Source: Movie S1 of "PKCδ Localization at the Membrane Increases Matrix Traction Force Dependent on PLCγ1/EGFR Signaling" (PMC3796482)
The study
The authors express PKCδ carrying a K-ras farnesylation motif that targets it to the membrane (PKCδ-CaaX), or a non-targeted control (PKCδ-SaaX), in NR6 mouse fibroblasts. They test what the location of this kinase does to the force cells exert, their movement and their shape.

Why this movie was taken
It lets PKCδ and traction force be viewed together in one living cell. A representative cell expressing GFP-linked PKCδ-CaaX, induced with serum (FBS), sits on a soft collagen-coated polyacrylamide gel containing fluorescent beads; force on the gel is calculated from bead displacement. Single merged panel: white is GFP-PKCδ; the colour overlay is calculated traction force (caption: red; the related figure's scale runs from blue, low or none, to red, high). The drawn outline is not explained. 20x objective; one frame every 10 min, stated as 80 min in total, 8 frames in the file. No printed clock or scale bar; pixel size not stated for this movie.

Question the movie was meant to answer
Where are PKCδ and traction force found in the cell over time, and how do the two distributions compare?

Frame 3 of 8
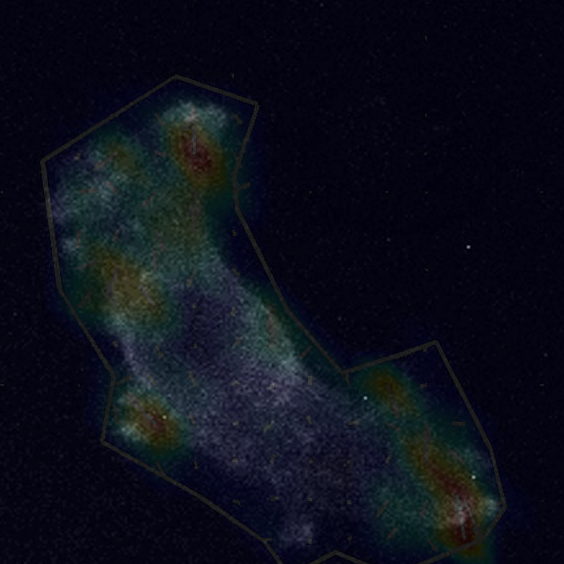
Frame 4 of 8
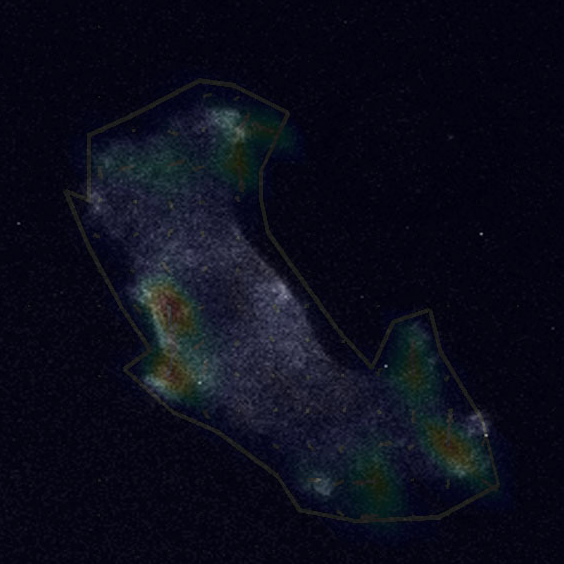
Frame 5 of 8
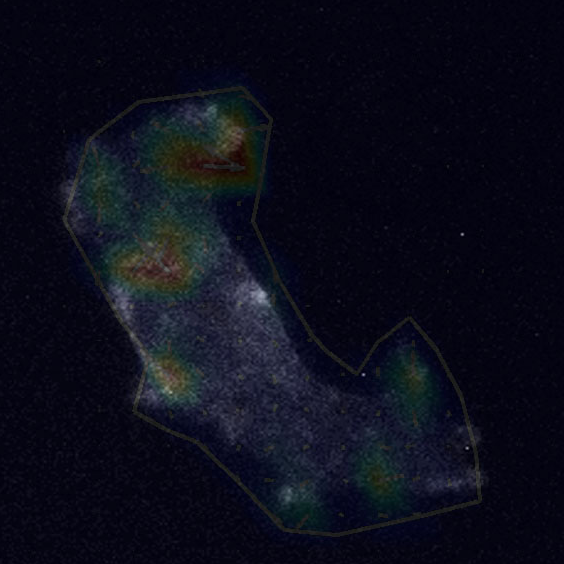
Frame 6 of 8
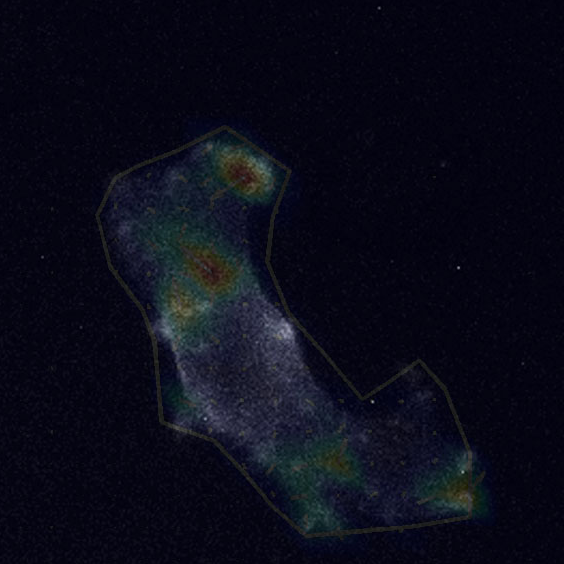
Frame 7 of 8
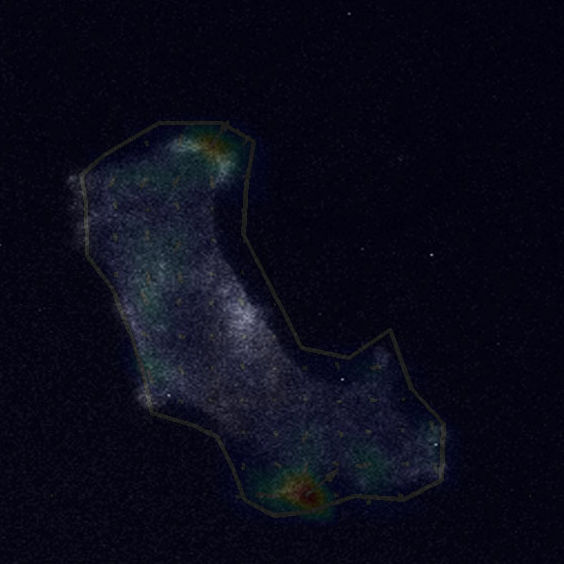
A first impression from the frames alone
One margin site goes through load, PKCδ gathering, PKCδ broadening, then reload. Seen in frames: this margin carries moderate diffuse traction at frame 3. It gathers a compact PKCδ spot at frame 4 as the force fades, and stays bright but almost unloaded through frames 5-7. At frame 8 it carries the strongest traction of the cell. The close-ups suggest the spot is already broader and less compact at frame 7, before the force returns, so dispersal may come before loading and not result from it. Inference: kinase may gather at an unloaded site, such as a ruffle or a disassembling adhesion, and leave before the site can bear load. That is a cycle with opposite phases, not a simple 'PKCδ then force' order. Chance convergence is a serious alternative, because many sites load during the movie and this is one event.

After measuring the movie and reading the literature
Bright kinase patch later sits under force
In one cell (1 site, 1 event) a bright patch of membrane-targeted PKCδ at the cell edge showed little displayed force for four frames and then lay under that frame's force peak, but the patch was still there when the force appeared, so the proposed 'gather, leave, then load' cycle is not supported.

Several needed tests cannot be run: absolute force across frames, raw registered data, more cells, faster imaging. All that follows is one cell, one site, one event.

What is seen. After correcting the images, a PKCδ spot on the concave margin stays within about 10 px from frame 4 to 8 and reaches 4.8 times the cell median. Displayed traction there is 0.11-0.19 of the colour range in frames 4-7 and 0.87 in frame 8, that frame's peak. Both values survive 20-px shifts.

What fails. The reader proposed that kinase disperses before force returns. At frame 7 the spot is wider, but its above-threshold area grows from 1114 to 1740 px and its surroundings brighten while the centre loses about 14%. The patch enlarged. In frame 8 it remains, dimmer, at 2.4 times the cell median, under the force. The kinase had not left.

What the movie cannot show. Every frame's peak reaches the top of the colour scale, so fading and reloading in absolute force cannot be read. The GFP picture was resized by different amounts in x and y in each frame, while the traction grid stayed square; the layers were apparently fitted by eye, leaving about 5% stretch error and 10-20 px of offset. Frame 3 'load' is part of a broad wash, with no compact spot there yet.

Does the order repeat in this cell? Of 6 distinct bright spots that began at low traction, 2 exceeded 0.6 within three frames: this one and the lower-right tip. This is more than margin positions would predict (4 of 10 spot-frames against 0.59), but three of the four are this same site. The tip's low start is doubtful because its spot straddles the drawn outline, beyond which constrained traction is near zero. The same edge effect may explain its apparent opposite phase. Four of 6 sites do not load, and a similar patch on the opposite margin unloads and never reloads. Across 12 sites PKCδ shows no consistent relation to same-frame (0.09) or next-frame (-0.18) force. The other two movies have no traction.

The paper says PKCδ correlates with force 'prior and during' localization but tracks no site; Fig 2c shows this spot with low traction at the time matching frame 6. The nearest timing work, on FAK, finds force and kinase activity in step with force leading by under a minute, invisible at 10-min frames.

Verdict: a persistent patch and one later overlap with displayed force are real. The opposite-phase cycle is not supported. That the patch primes later force is not excluded (about 10-15%); mechanism is untested.

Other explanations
1. PKCδ patch comes first and stays, then force builds at the same site. For: frames 4-8 here, tolerant to 20-px shifts; a second candidate at the lower-right tip, bright at 3.7 times in frame 1 with 0.03 traction, then 0.46 and 0.89 in frames 2-3. Against: in frame 1 that tip spot lies on the outline corner and partly outside it, and constrained traction is near zero there by construction; 4 of 6 low-start sites do not load; mean next-frame correlation is -0.18. About 15%.
2. The reader's cycle: kinase gathers at an unloaded site and leaves before load. For: low displayed load in frames 4-7; wider spot at frame 7; at the tip site PKCδ is brightest in frames 1 and 8 when displayed force is low, rank correlation -0.24. Against: those tip spots straddle the outline in both frames; at the reported site the patch grew in frame 7 and remains in frame 8, with rank correlation 0.05. About 4%.
3. The frame 8 overlap is misplaced by the overlay or the constrained solution. For: stretching, outline off the GFP edge. Against: frame 8 stretch is near the mean and 20-px shifts keep overlap. About 11%.
A separate question, the nature of the spot: a thick or ruffled margin or membrane pile-up is as likely as kinase recruitment (about 50%), untestable without a membrane or volume marker; compatible with all of the above.

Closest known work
Nearest opened: PMC3796482 (source): same movie; states that PKCδ and force correlate, with force 'prior and during' localization; does not describe this site. What is left as new: only that 1 patch in 1 cell preceded displayed force by up to four frames and stayed.
PMC12494029 (opened at passages): traction and FAK activity oscillate in step at single adhesions, period about 5 min, force leading FAK by about 30-60 s. Differs: FAK activity, micropillars, far faster than 10-min frames, force leads.
PMC11217342 (opened at passages): local myosin-II build-up and a traction rise precede adhesion sliding and disassembly. Differs: microtubule/KANK trigger, no PKCδ.
PMC1839898 (not opened; title and opening only): fibroblast motility model with contractile signalling nodes.
Seven searches showed no report of PKCδ gathering at an unloaded site and leaving before loading; the search covers titles and abstracts only.

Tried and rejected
Raw overlay measurement: rejected once the GFP layer was found to be stretched by frame. Comparing force strength across frames: rejected, every frame fills its colour scale. Gaussian widths in frames 1-3 and 8 hit the fit bound and are not used. Focus as the only reason for the frame 7 width: contrast drop is small. Bleaching: cell median GFP does not fall (23.1 to 27.8). My earlier statement that only this spot went from low to high force was true for the next frame above 0.6 but too narrow: over three frames the lower-right tip does too. Site-wise and whole-cell lag correlations: no general lead or lag. Best outline-to-GFP overlap shifts reach about 17 px, so force position is uncertain by about that.

